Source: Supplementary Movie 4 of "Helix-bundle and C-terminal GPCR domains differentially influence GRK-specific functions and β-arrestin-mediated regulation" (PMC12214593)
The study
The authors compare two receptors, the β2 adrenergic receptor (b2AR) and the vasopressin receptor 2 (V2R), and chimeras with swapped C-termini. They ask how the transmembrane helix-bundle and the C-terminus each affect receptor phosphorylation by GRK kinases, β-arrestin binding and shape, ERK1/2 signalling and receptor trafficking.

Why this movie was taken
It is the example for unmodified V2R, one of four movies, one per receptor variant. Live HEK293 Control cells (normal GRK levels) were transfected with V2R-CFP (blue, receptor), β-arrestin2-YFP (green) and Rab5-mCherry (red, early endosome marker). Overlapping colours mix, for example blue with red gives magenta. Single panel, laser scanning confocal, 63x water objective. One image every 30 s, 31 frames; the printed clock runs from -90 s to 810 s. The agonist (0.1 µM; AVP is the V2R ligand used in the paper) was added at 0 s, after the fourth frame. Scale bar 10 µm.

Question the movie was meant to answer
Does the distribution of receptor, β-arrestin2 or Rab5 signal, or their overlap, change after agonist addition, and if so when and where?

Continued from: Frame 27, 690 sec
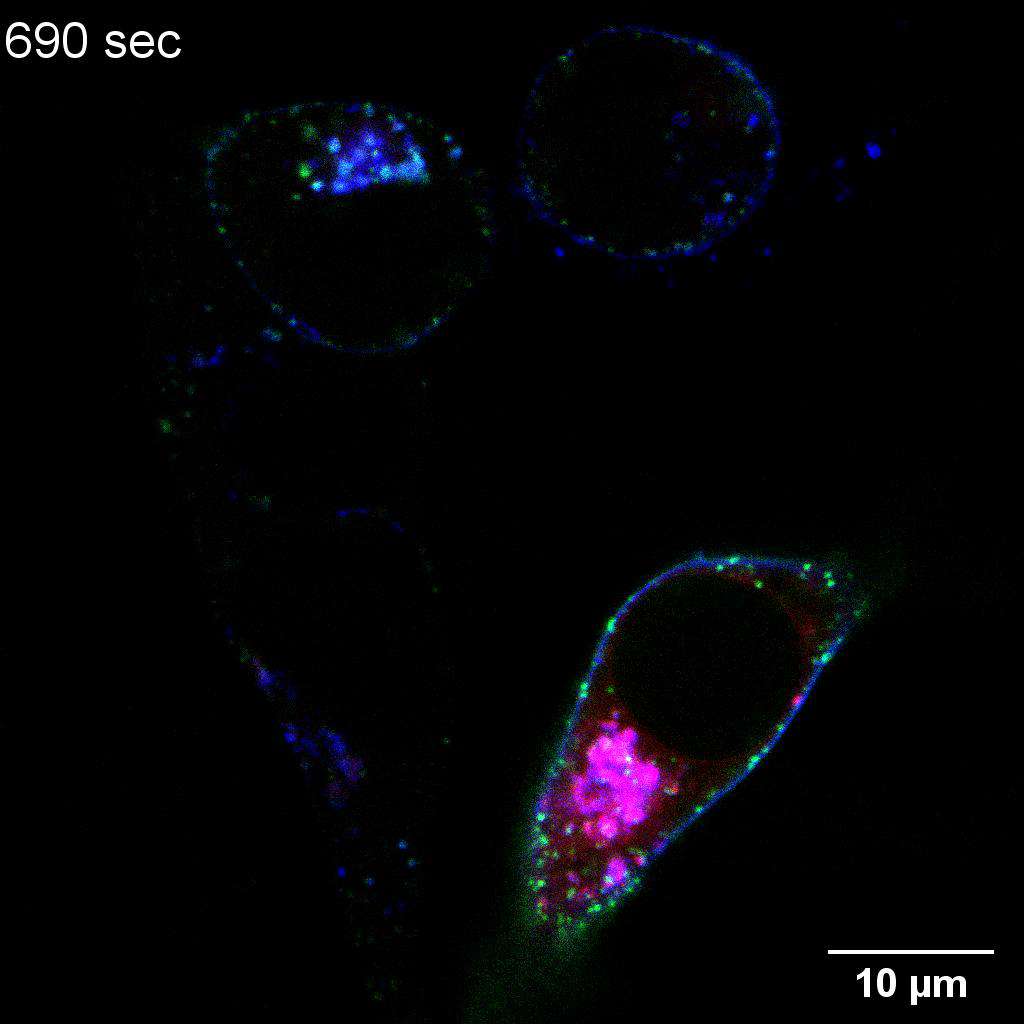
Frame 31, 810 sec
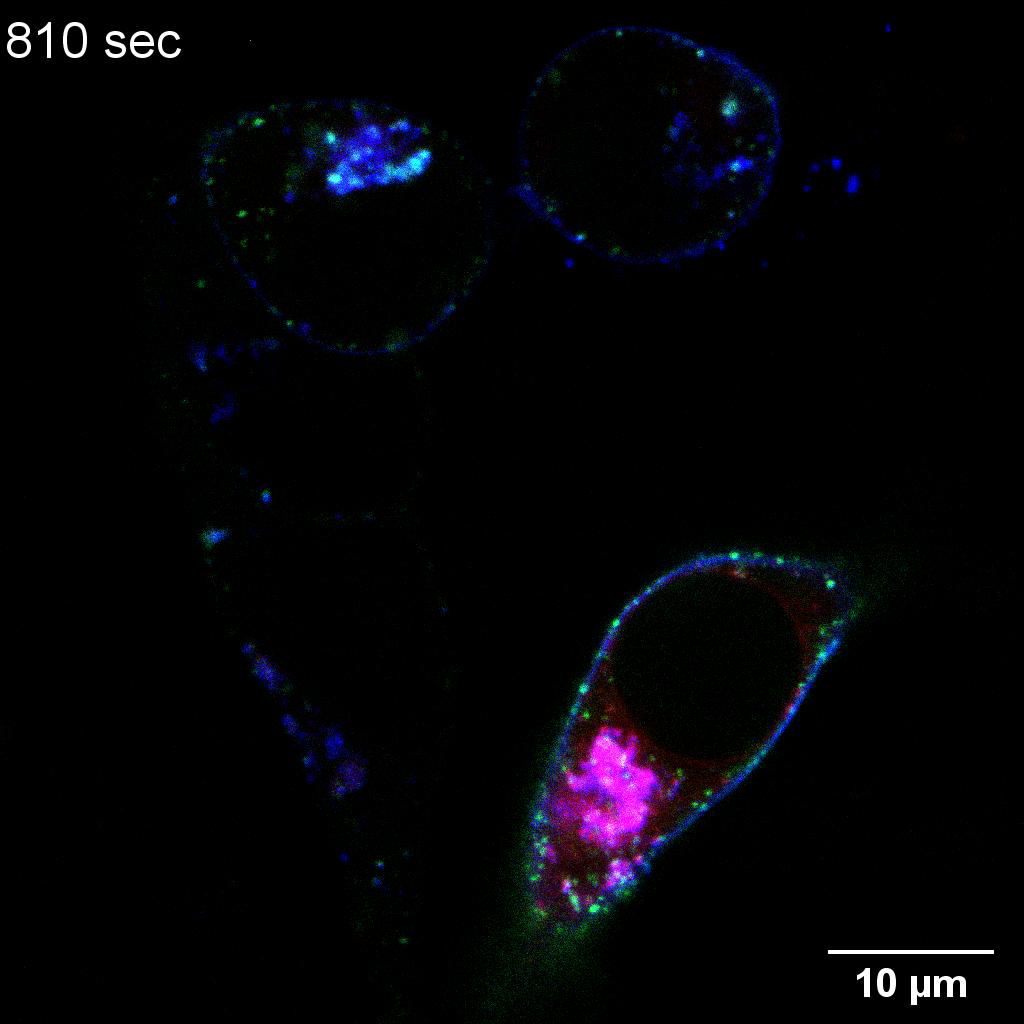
By the end of the recording, the cells hold V2R and β-arrestin2 together in consolidated internal compartments, and cytosolic arrestin has still not recovered. In the upper left cell, receptor–arrestin spots along the nuclear side of the V2R cluster draw into a compact, elongated body at 780–810 s, resembling one seen there at 510–540 s, probably through endosome clustering or fusion, while surface arrestin stays low. This body carries little or no Rab5, whereas an equally bright one at the opposite end of the cluster is clearly Rab5-positive. Some complexes may therefore have moved on from early endosomes to a later or recycling compartment with arrestin still bound, though weak Rab5 expression and bleaching leave this uncertain. The upper right cell shows larger receptor–arrestin bodies at 810 s, one only a haze at 780 s, so movement into focus may contribute.

In the strong expresser, triple-labelled points continue to fill the large cluster, whose arrestin signal is more than double its level at 210–330 s, and pale V2R–arrestin–Rab5 structures are clearer at its narrow end. This strengthens the case for early endosome entry, though bright Rab5 limits certainty. V2R still lines its surface, so uptake is incomplete.

Overall, arrestin reached the surface within about 60–90 s and moved inward over minutes, fitting V2R's stable arrestin binding. Dissociation and receptor recycling are not evident within 810 s.

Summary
Agonist-activated V2R captures β-arrestin2, probably after GRKs phosphorylate its C-terminus, and the complexes enter the cell together. At rest (-90 to 0 s), V2R lined the plasma membrane and filled perinuclear clusters, while arrestin was diffuse in the cytosol. Arrestin reached the surface patchily by 60 s and clearly by 90 s. It largely left the cytosol by 120 s in the upper left cell and by 150–180 s in the strongest expresser. Surface spots, probably clathrin-coated pits, brightened through 210 s. From 270–330 s, arrestin spots appeared deeper in the cytoplasm and in the upper left cell's perinuclear V2R cluster. The strongest expresser's cluster followed, with first points from about 390 s and many by 540–570 s. By 510–570 s, larger V2R–arrestin bodies had formed beside the nucleus, and they were most consolidated at 780–810 s, probably through endosome clustering or fusion. Arrestin never visibly returned to the cytosol, which fits V2R's known stable arrestin binding (PMC10586804). The strongest expresser kept much V2R at its surface, so uptake was incomplete.

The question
The movie answers this largely. Arrestin redistribution is clear: cytosolic at -90 s, on the V2R-lined surface by 90 s, increasingly internal from 330 s, and overlapping perinuclear V2R at 570 and 810 s. V2R internalisation is well supported: surface V2R in the upper left cell falls by about a third by 690 s while its internal cluster does not dim, but receptor already inside before agonist obscures the amount taken up. Rab5 shows no convincing redistribution of its own beyond an early focus shift. Overlap with Rab5 has two lines of evidence. In the upper left cell, arrestin enters a V2R cluster that already carried weak Rab5, from about 270–330 s, and one compact body holds all three at 540–600 s. In the strongest expresser, arrestin points accumulate in the V2R–Rab5 cluster from about 390 s and more than double its arrestin signal by 810 s. Near-saturated V2R and Rab5 there, and weak Rab5 elsewhere, leave early endosome entry probable rather than proven. No vehicle control is shown, so agonist dependence rests on timing. In the study's β2AR example movie, much arrestin stays cytosolic over the same period, which argues that bleaching alone does not empty the cytosol here.

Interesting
First, paired arrestin dots sit beside the nucleus in two cells at 90 s, within or next to the receptor cluster, and one dot with a blurred partner precedes agonist. They are probably centrioles, where tagged β-arrestin2 forms one or two bright spots (PMC2579577; moderate confidence). They become hard to follow later, perhaps because V2R competes for arrestin, though focus could explain it. Centrin co-labelling and z-stacks would test this.

Second, internal arrestin bodies in the upper left cell are not all alike. Some carry V2R and Rab5, the elongated nuclear-side body at 810 s has V2R but little Rab5, and several small spots show little V2R, even at 570 and 810 s. The bodies may be at different stages of endosome maturation, and in other receptors arrestin can stay at clathrin structures after leaving the receptor. Dim CFP and mCherry, or vesicle movement between channels, may be likelier (low confidence). Simultaneous imaging with brighter labels, clathrin and a late or recycling endosome marker would help.

Third, the strongest expresser clears arrestin more slowly and retains more surface V2R than the upper left cell, although its surface arrestin falls by nearly half after 240 s. The difference is visible, but its cause is uncertain: receptor abundance may exceed endocytic or arrestin capacity, or Rab5 overexpression may alter traffic. Titrating each component and measuring surface receptor across many cells would separate these.

